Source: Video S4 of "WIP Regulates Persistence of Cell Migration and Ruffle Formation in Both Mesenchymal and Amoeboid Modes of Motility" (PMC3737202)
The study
The authors compare normal cells with cells from mice lacking WIP (WASP Interacting Protein, an actin-binding protein that partners N-WASP and Nck). They study the movement of fibroblasts and B lymphocytes and their actin-rich protrusions.

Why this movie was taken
It is the WIP −/− half of a pair; a separate movie shows normal (WIP +/+) fibroblasts. Primary lung fibroblasts from WIP −/− mice were grown on glass coverslips for 12–24 h, starved of serum for 8 h, then placed in a Dunn chemotaxis chamber with 15% fetal calf serum in the outer well, giving a serum gradient. Single panel, phase contrast, grey scale, no fluorescent marker. Stated filming: 37°C, one image every 5 min for 8 h; the file holds about 233 distinct frames, more than this predicts, so the real time per frame is uncertain. No clock, scale bar or label is visible in the frames supplied, and the side facing the serum is not marked.

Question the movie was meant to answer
How do fibroblasts without WIP move in a serum gradient, in terms of direction, speed and path?

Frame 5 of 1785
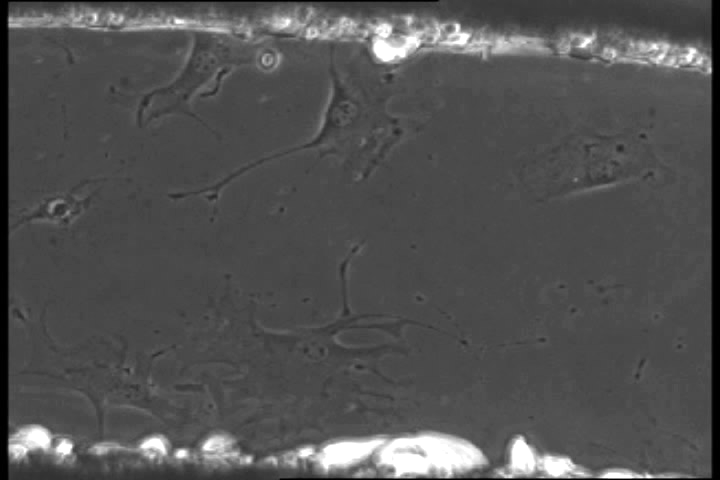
These are primary lung fibroblasts on the bridge of a Dunn chamber, where serum diffuses from the outer well toward the inner one; the bright, irregular borders are probably the bridge edges, so the gradient should run from one to the other. A fibroblast normally crawls by polymerising branched actin through the Arp2/3 complex, pushing out a lamellipodium, gripping the glass through integrin adhesions, and pulling up its rear with myosin. Serum factors such as PDGF can bias where that front forms. WIP binds N-WASP, an Arp2/3 activator whose stability depends only partly on WIP (PMC3397550), and links it to Nck and actin filaments, so the experiment asks whether cells without WIP can still turn a gradient into a persistent, directed path.

At the start the cells are attached and well spread, thin enough that nuclei and nucleoli show, but they share no obvious orientation. One fibroblast has a broad body and a process several nuclear diameters long, forked and thickened at its tip; it could be an exploring protrusion or a tail that has failed to release, and only motion will tell. A neighbour nearer the opposite edge sends slender arms several ways, while an isolated cell is broad and flat. Serum starvation, sparse plating or WIP loss could each contribute to these shapes.

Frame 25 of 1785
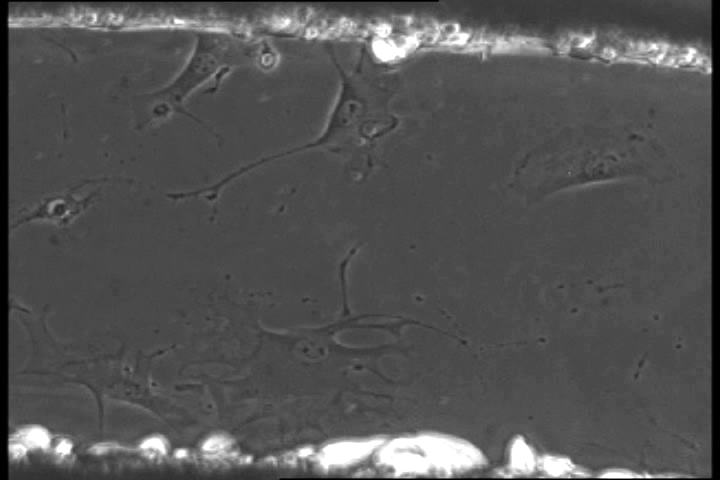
The fibroblasts are remodelling their edges without yet translocating. In the cell with the long process, the broad margin on the opposite side has reorganised: its long ridge is replaced by a folded, looped edge beside the nucleus, which looks narrower. This fits a lamellipodium that gripped poorly, lifted and folded back as a ruffle, though local contraction could look similar. The long process keeps its length and forked tip, so it looks anchored, weakening the idea that it is exploring; a stalled protrusion remains possible.

The neighbour along the same bridge edge has pulled in its concave front, leaving a compact, phase-dense knob while a thin side fibre stays attached. The isolated flat cell has also reshaped its margin, while the multi-armed cell keeps its arms in place.

Cells without WIP can therefore still remodel their edges, probably partly through WAVE-driven Arp2/3 actin, which does not need WIP. No shared direction has appeared.

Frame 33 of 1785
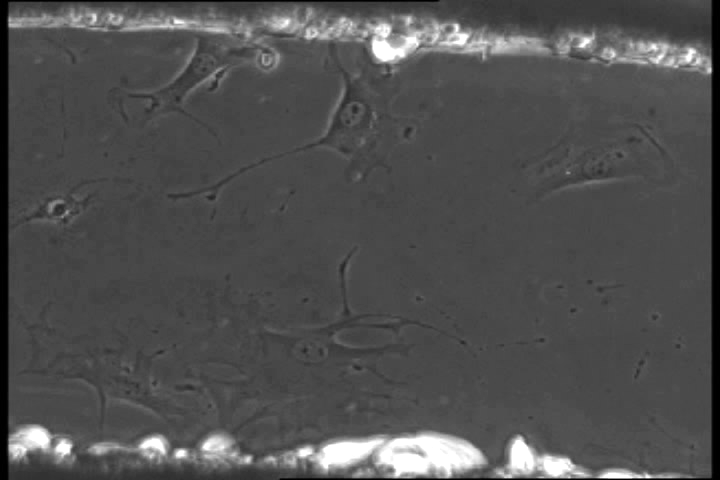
The fibroblasts are turning over ruffles within about one distinct image, probably a few minutes, while their bodies stay put. In the cell with the long process, the looped fold beside the nucleus has flattened into a thin, faint sheet with one small dense spot near its edge. Ruffles elsewhere form and collapse on this timescale, which supports the ruffle reading over sustained contraction. The nucleus now looks rounded, so its earlier narrowness was probably the overlying fold. The long process is unchanged, again suggesting an anchored tail.

In the neighbour along the bridge edge, the dense knob has opened into a curved, ridged protrusion, so that retraction was brief. The isolated flat cell has raised a thin arc at its far end, probably a ruffle from renewed actin assembly, though a lifted edge would look alike.

These active edges face different ways. The multi-armed cell holds its arms, so protrusion has not yet become directed travel.

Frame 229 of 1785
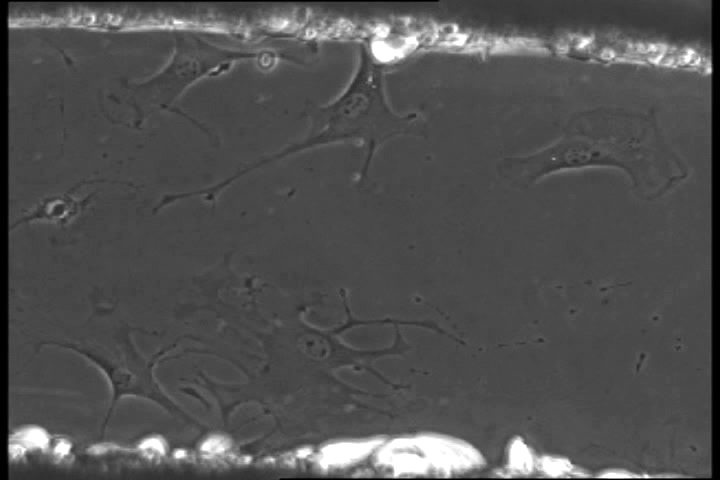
The fibroblasts are now trading broad sheets for narrow arms while their nuclei shift by no more than about one nuclear length, so they protrude and contract without translocating. In the cell with the long process, the thin sheet beside the nucleus withdraws between its fixed points, leaving two short arms with concave edges between them, as expected when myosin tension pulls on a margin held by a few adhesions. Its long process thickens at the base and its tip creeps outward and bends, while the side spur stays put. That makes my anchored-tail reading too simple: the tip is still remodelling and may be a slow protrusion.

The multi-armed cell draws back most of one arm, mainly in one middle stretch, which suggests adhesion release, yet its body does not follow. The isolated cell spreads at both ends, and its nucleus shifts away from its broader sheet. Such competing fronts probably cancel net movement, but whether WIP loss is responsible needs the normal cells for comparison.

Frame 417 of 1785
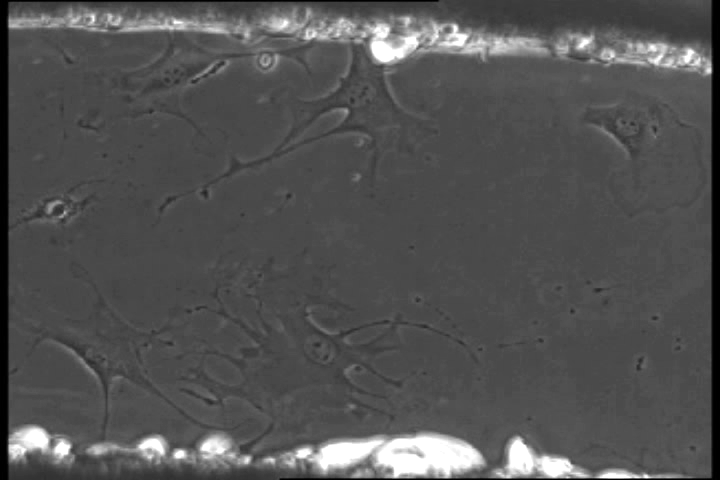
The isolated fibroblast resolves its two competing fronts and becomes polarised. It holds both sheets at first, then loses the narrower one within about 10 min as its nucleus jumps toward the broad sheet, whose margin briefly thickens into a ridge. This fits rear adhesions giving way under myosin tension. A thin, fan-shaped lamellipodium then spreads ahead while the nucleus only creeps, so most of its roughly two-nuclear-length advance comes early. That supports the idea that competing fronts had cancelled movement, and shows that cells without WIP can still build a broad lamellipodium, probably through WAVE. Its path is oblique: mostly along the bridge, but also over one nuclear diameter toward the nearer edge, so it gives no clear sign of following the gradient.

A fibroblast against the opposite edge moves too. Its nucleus creeps about one diameter away from that edge over roughly an hour, drawing out a tail still fixed there. In the cell with the long process, a gap opens in the broad base of the process and widens into an oval as thin sheet withdraws, so the base splits into two arms while the tip stays nearly fixed. The multi-armed cell withdraws one arm without shifting its nucleus. Some cells therefore translocate, but in different directions.

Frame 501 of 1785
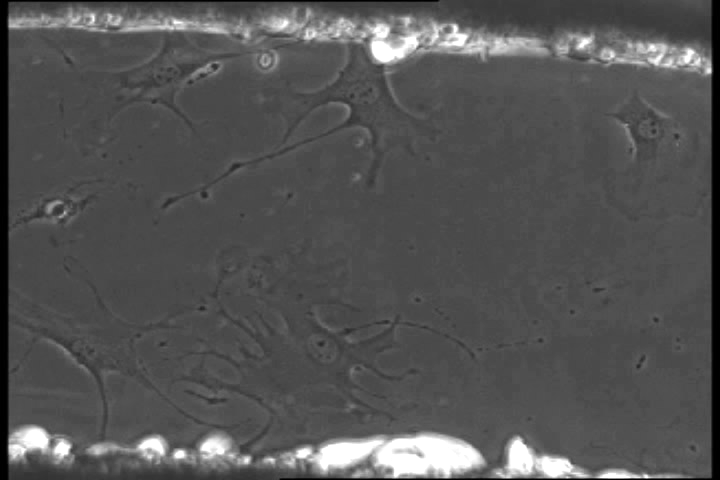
The isolated fibroblast keeps its polarity and crawls on, its nucleus creeping steadily about one nuclear length toward the broad sheet. Its pointed rear holds almost still at first, then shortens near the end as the concave rear margin moves up. Protrusion and rear release are therefore loosely coupled, probably because myosin tension builds until old adhesions fail. The sheet's front leaves the field, while its flank nearest the bridge edge draws in around a new pointed corner, suggesting a surviving adhesion there. The path now runs mainly along the bridge, so persistence without WIP has not become clear gradient-following.

In the cell with the long process, the process straightens and thins, and its tip loses its bent end, while the sheet beside it pulls back to a concave edge. This fits contraction against an anchored shaft and weakens my slow-protrusion idea. Nearer the opposite bridge edge, the multi-armed cell remodels its arms around a fixed nucleus, while the fibroblast with the fixed tail creeps on by about half a nuclear diameter, away from that edge.

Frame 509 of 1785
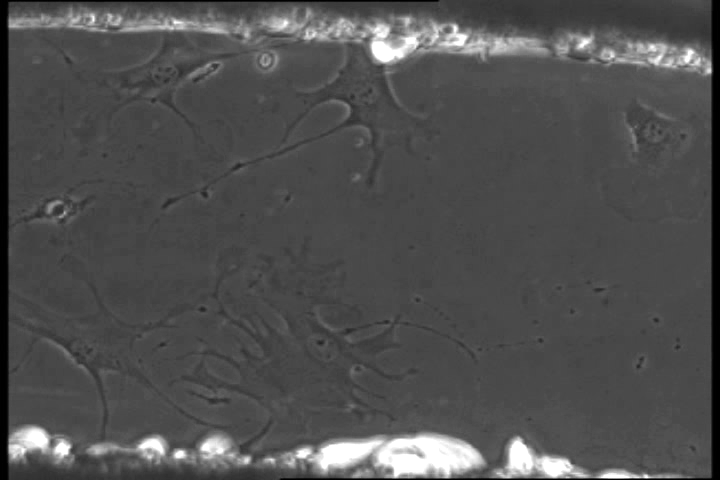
The isolated fibroblast releases its trailing edge within about one distinct image. Its pointed rear spike snaps back by nearly a nuclear diameter, leaving a blunt rear and a straighter flank, while the nucleus advances only about a quarter of its diameter. A rear that moves faster than the body suggests a sudden loss of adhesion under myosin tension, supporting the idea of stored tension.

The front barely moves: the thin lamellipodium's margin holds about four nuclear diameters from the nucleus, so this step is rear release rather than new protrusion. Much of that sheet faces the middle of the bridge, so my description of a front simply leaving along the bridge was too narrow. Steering across the bridge is possible, but with the serum side unmarked it cannot be called chemotaxis.

The multi-armed cell's faint, folded margin becomes jagged toward mid-bridge, either through new protrusion or through partial retraction between adhesions. Its nucleus stays put, and the long process is unchanged.

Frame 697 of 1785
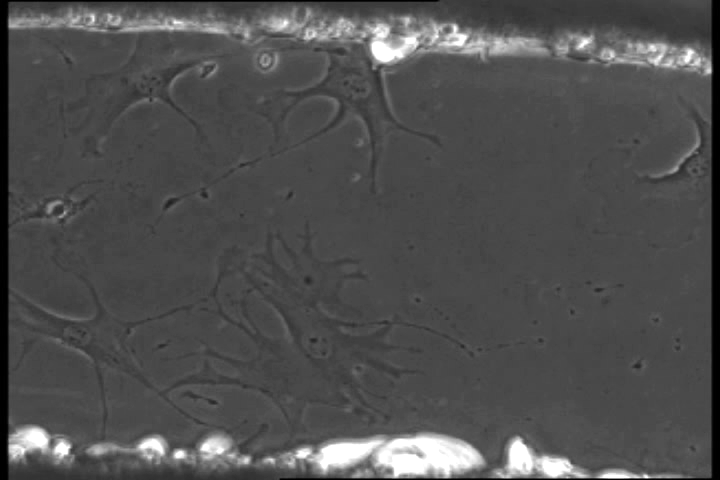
The isolated fibroblast is now crawling persistently, and its axis has turned obliquely toward mid-bridge. Its nucleus advances about two and a half diameters along a fairly steady diagonal, while the thin lamellipodium's mid-bridge margin moves roughly one, so this time the front extends as well. Late on, the corner nearest the bridge edge gives way, merging two concave margins into one smooth crescent. This fits failure of its last adhesion there, leaving myosin tension to draw the rear into an arc. A small dense spot stays where the old rear stood, probably a shed adhesion remnant. Cells without WIP can thus persist and steer, though one oblique path cannot show chemotaxis.

The cell with the long process consolidates its faint flank into a narrow arm, but its nucleus barely shifts. Beside the multi-armed cell's fixed nucleus, the jagged margin becomes radiating fingers around a dense spot; this may be a second, overlapping fibroblast, making my single-cell reading uncertain.

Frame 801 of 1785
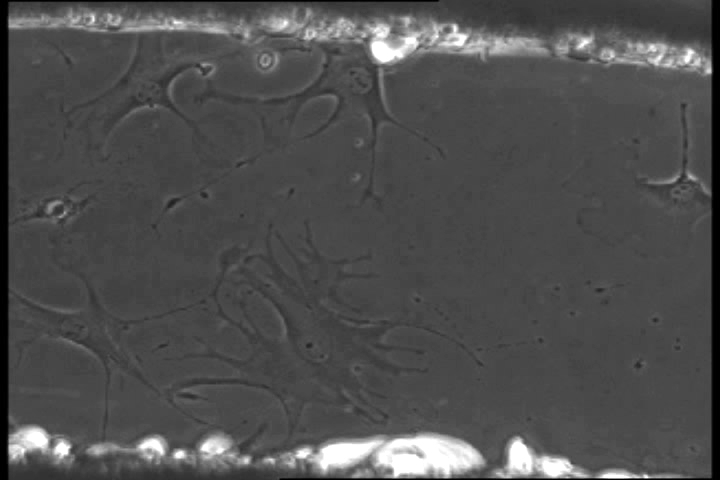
The isolated fibroblast swings its axis across the bridge and forms a proper tail. Its nucleus advances about one diameter toward mid-bridge, drifting slightly back along the bridge, so its earlier lengthwise direction is lost. A second concave margin opens on its far flank midway through, and the broad rear narrows to a thin, straight, phase-dense strand whose tip stays near the bridge edge and shortens only late. This fits myosin tension drawing in both flanks while a small adhesion holds the tip. Ahead, a very thin, scalloped lamellipodium persists, so front and rear remain distinct without WIP. The turn could follow the gradient or be spontaneous; the unmarked serum side leaves this open.

In the cell with the long process, the sheet facing its neighbour hollows into a smooth arc carried by a narrow arm, while its nucleus barely shifts. In the radiating fibroblast, notches deepen between fingers and the dense spot fades, weakening my guess of a second cell there.

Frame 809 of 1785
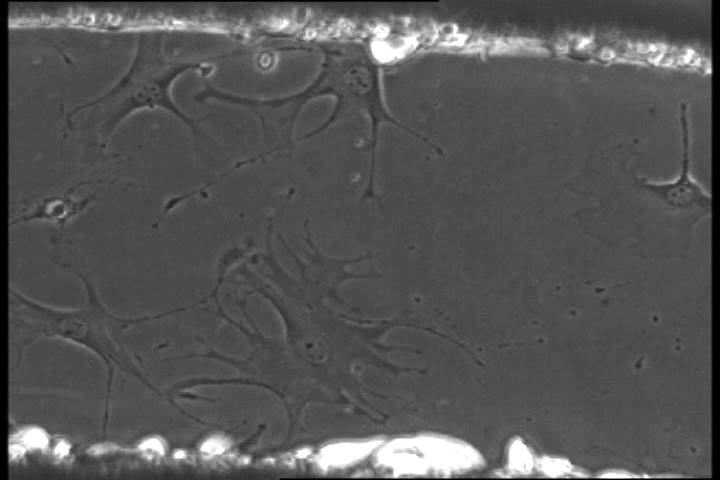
The isolated fibroblast pauses as a whole while its front stays active. Over this roughly one-image step its nucleus barely shifts, and the tail keeps its length and tip position, so rear adhesion still balances the pull of the cell body. Ahead, the very thin lamellipodium redraws its scalloped margin without clear net advance, and one dense stretch of that margin becomes fainter. This fits local ruffling or edge flattening as Arp2/3-built actin turns over, though so thin an edge is near the limit of phase contrast. The tail therefore still holds, and advance remains intermittent rather than continuous.

In the cell with the long process, the arm carrying the hollowed arc becomes smoother and more distinct, probably as thin sheet is drawn into it, while the process holds. The radiating fibroblast keeps its fingers, but the knob at its end loosens and a small dense spot appears beside it, probably a ruffle. Its nucleus stays put, so remodelling remains local.

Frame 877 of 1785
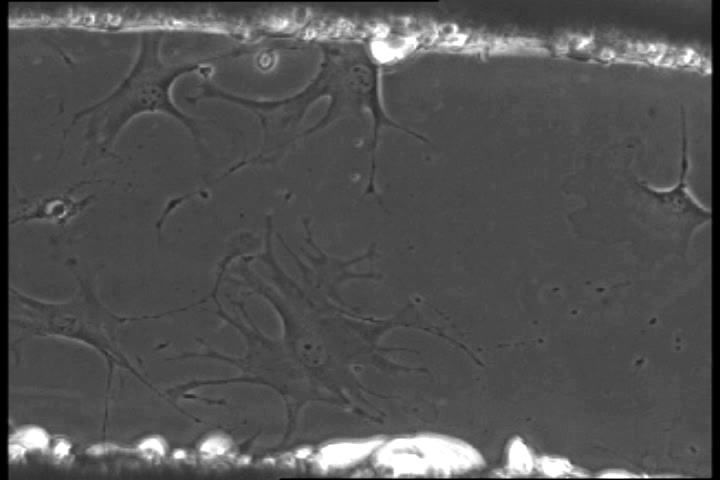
The isolated fibroblast is emptying its tail without freeing the tip. Early in the interval the tail's outer half thins to a faint thread, while phase-dense material collects nearer the cell body, yet the thread's end stays almost fixed. This fits cytoplasm being drawn forward under myosin tension along a retraction fibre still held by a tip adhesion, unlike the earlier abrupt snap. The nucleus creeps only about a third of its diameter toward mid-bridge, and the scalloped lamellipodium shifts its margin with little net gain. The slow rear may therefore be limiting advance, although the front is hardly driving it either.

In the cell with the long process, thin sheet fills in beside the arms and narrows the enclosed gap, while a separate side arm shortens. The process thins where it joins that sheet, so it may be losing its link to the body, but its outer part remains. The radiating fibroblast webs one notch between fingers, around a nearly fixed nucleus. Local spreading still produces little travel in these cells.

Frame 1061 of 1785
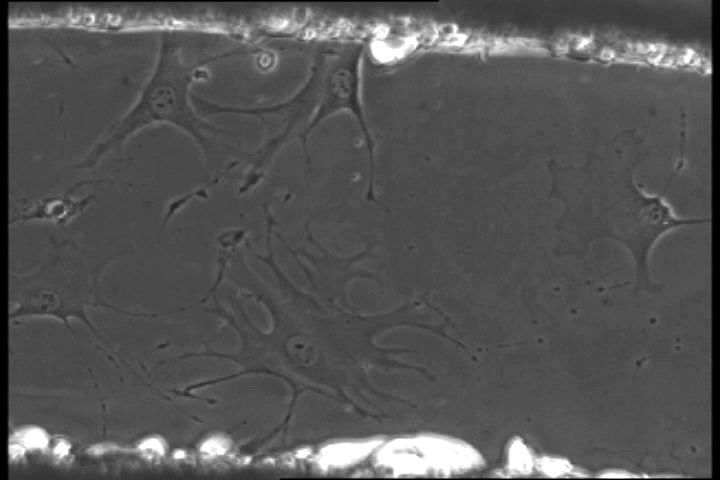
Several fibroblasts now move while old attachments drain or fail. The isolated cell's tail goes on emptying without breaking: a dense bead stays near its middle, the part beyond breaks up into smaller beads on an almost fixed line, and the stretch next to the body thins to a fine thread that still reaches the bead. This fits cytoplasm and membrane being drawn out under tension while the tip adhesion outlasts them. Its nucleus advances about one diameter, mostly back along the bridge, while the thin sheet ahead persists and a new flank arm turns toward mid-bridge. This weakens my idea of steady steering across the bridge.

The cell with the long process does lose its link, stranding the outer process as a beaded remnant. Its sheet narrows into an arm along the same track, acquiring a dense, probably ruffling tip, as its nucleus shifts about one length and another spur disappears. The fibroblast with its tail fixed at the opposite bridge edge advances about one nuclear diameter further from it, leaving beaded arms behind. The radiating cell still barely travels. Cells without WIP can move, but their headings differ, so a shared response to serum remains unshown.

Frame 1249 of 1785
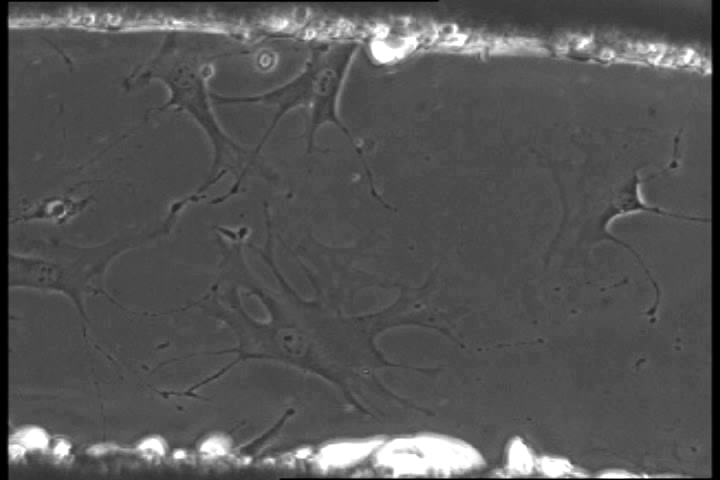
Several fibroblasts are now failing rear attachments and switching axes. The neighbour along the bridge edge empties its long oblique arm gradually, then loses it abruptly within about 5 min, leaving a thin trace on the glass. Its nucleus advances about one diameter toward the bridge edge, more than half of this before the arm goes, and its mid-bridge arm lengthens. Movement therefore does not wait for release; the arm probably drains under myosin tension until its last adhesion gives. That arm and a broad new one from the lower fibroblast, whose nucleus also advances about one diameter away from the opposite edge, reach the stranded remnant, though contact cannot be proved.

The isolated fibroblast's nucleus moves over one diameter back along the bridge, behind a thin sheet. Its flank arm lengthens, then empties into a thread with a dense tip, so it became a trailing fibre, not the turn I suggested. A fine strand still joins the body to the bead on its old tail, which stretches as the cell moves off.

The radiating cell strands one arm but barely travels. Release works without WIP; shared direction still does not appear.

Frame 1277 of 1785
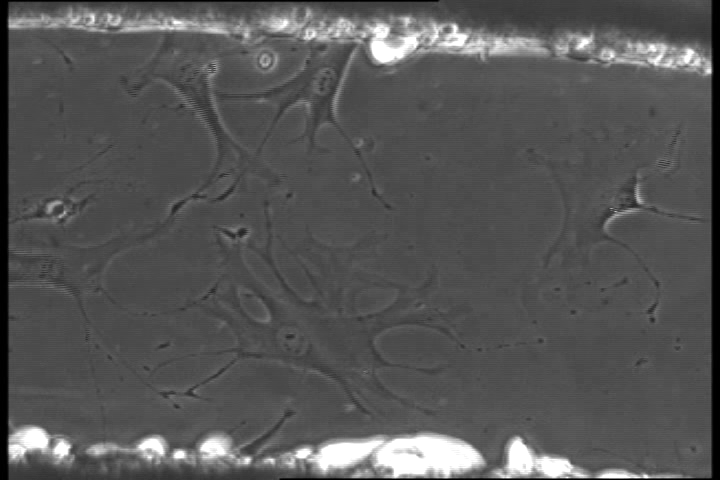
The neighbour along the bridge edge drops another side attachment, and its body tightens into a narrower bridge-spanning shape. Within about one distinct image, the short arm between its upper side arm and its mid-bridge arm lets go, leaving a thin trace on the glass; the notched flank becomes one long, smooth arc that then holds. This fits adhesion failure under myosin tension, with the remaining ends now bearing the pull. Its nucleus barely shifts, so this is reshaping rather than a step forward. The mid-bridge arm still meets the lower fibroblast's arm at the old remnant, which could be helping to anchor it.

In the cell with the long process, a hollow opens beside its central spur as thin margin draws back. The isolated fibroblast pulls the dense knot on its upper trailing thread closer, while its far attachments hold; its nucleus hardly advances. The radiating cell redraws its mid-bridge fingers around a fixed nucleus. Release remains abrupt and local, with no common heading. Striping in the last frame comes from blended images, not from the cells.

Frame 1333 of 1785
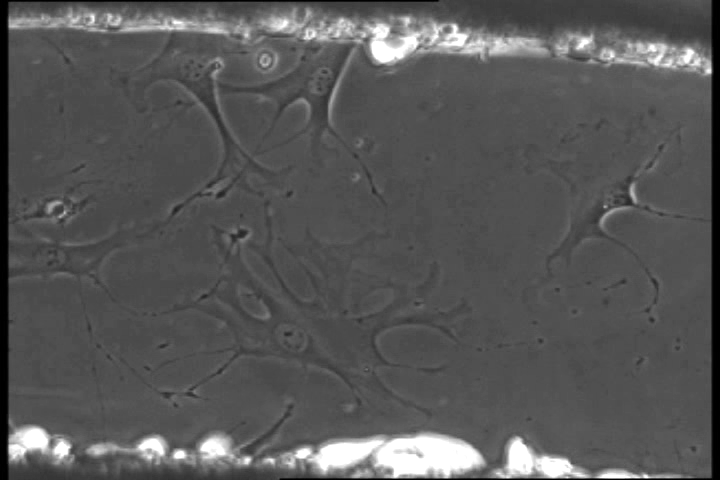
The fibroblasts keep reworking their margins faster than they move. In the lower fibroblast, the broad base of its trailing arm collapses early into beaded threads and its lower flank draws into a smooth arc. The nucleus shifts only about a third of its diameter, consistent with myosin emptying an arm whose outer adhesions hold. Its arm toward the old remnant thins at the far end, so any anchoring contact there looks weak.

The neighbour's upper side arm does the reverse. Its dense, hooked tip fades and a thin, uneven sheet spreads from it around a fixed nucleus, as expected if a ruffle flattens and Arp2/3-driven protrusion resumes. The side losing attachments can thus also protrude.

The isolated fibroblast draws its upper knot into a thicker, beaded arm while its leading sheet narrows toward a pointed corner; its nucleus hardly advances. The radiating cell extends ragged fingers along the bridge without travelling. Protrusion continues without WIP, but still in uncoordinated directions.

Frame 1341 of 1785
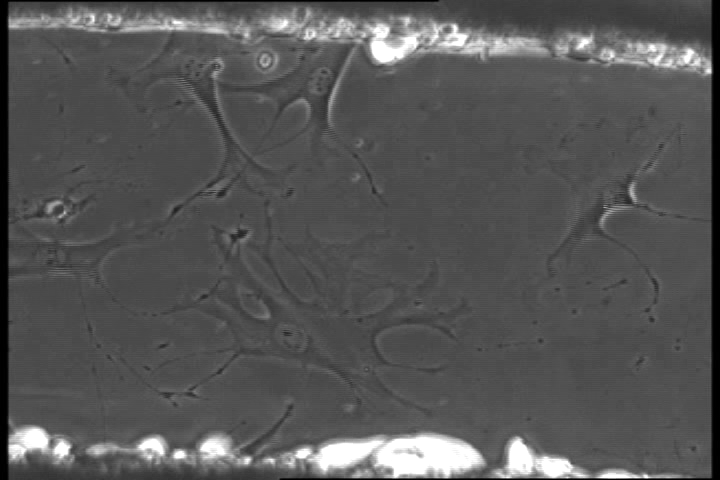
The fibroblasts hold their shapes through this short interval, which contains a single acquired image until its final frame. That frame blends in the next moment, and the isolated cell is the clearest place where it does not match: both margins of the arm leading to its pointed corner are doubled, so a contraction there is probably beginning. Its sheet, upper beaded arm and two trailing fibres stay in place, which would fit weaker adhesions starting to fail between stronger ones. The blend shows that something moved but not how far; any shift of the nucleus is too small to call.

The radiating cell and the lower fibroblast keep their fingers and arms around nearly fixed nuclei, and the shaft of the neighbour along the bridge edge changes only at its striped margin. Nothing here establishes new travel or a shared heading, so remodelling without WIP remains local and intermittent.

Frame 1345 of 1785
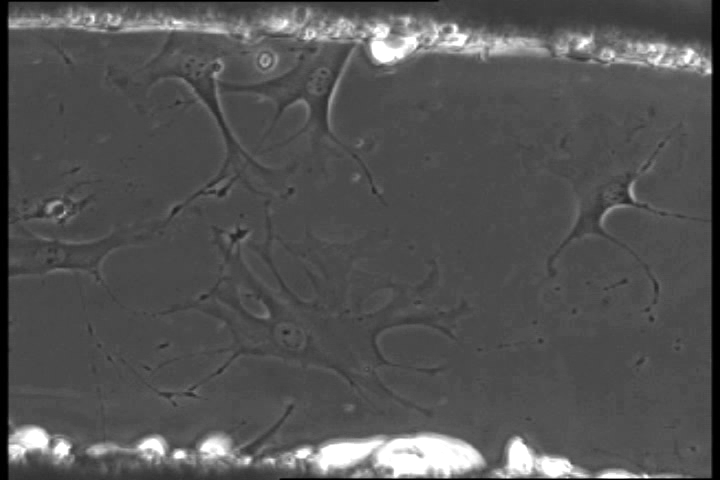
The isolated fibroblast has completed a small contraction, narrowing the arm to its pointed corner from both sides. The flank between that corner and the thin sheet draws in by nearly half a nuclear diameter to a smooth concave arc, and on the other side a short spur and the web joining it to the lower trailing fibre are lost, leaving a second arc. The corner has become a narrow arm with a hooked tip, while that tip and both trailing fibres stay in place. This fits failure of weaker adhesions along the margins, with myosin tension drawing the free edges into arcs between stronger anchors. The nucleus hardly shifts, so the cell has narrowed without stepping forward.

The faint sheet beyond the nucleus persists, so the cell probably keeps a possible front there. The radiating cell and the fibroblasts near the bridge edge keep essentially the same arms and nuclear positions, and no shared heading emerges.

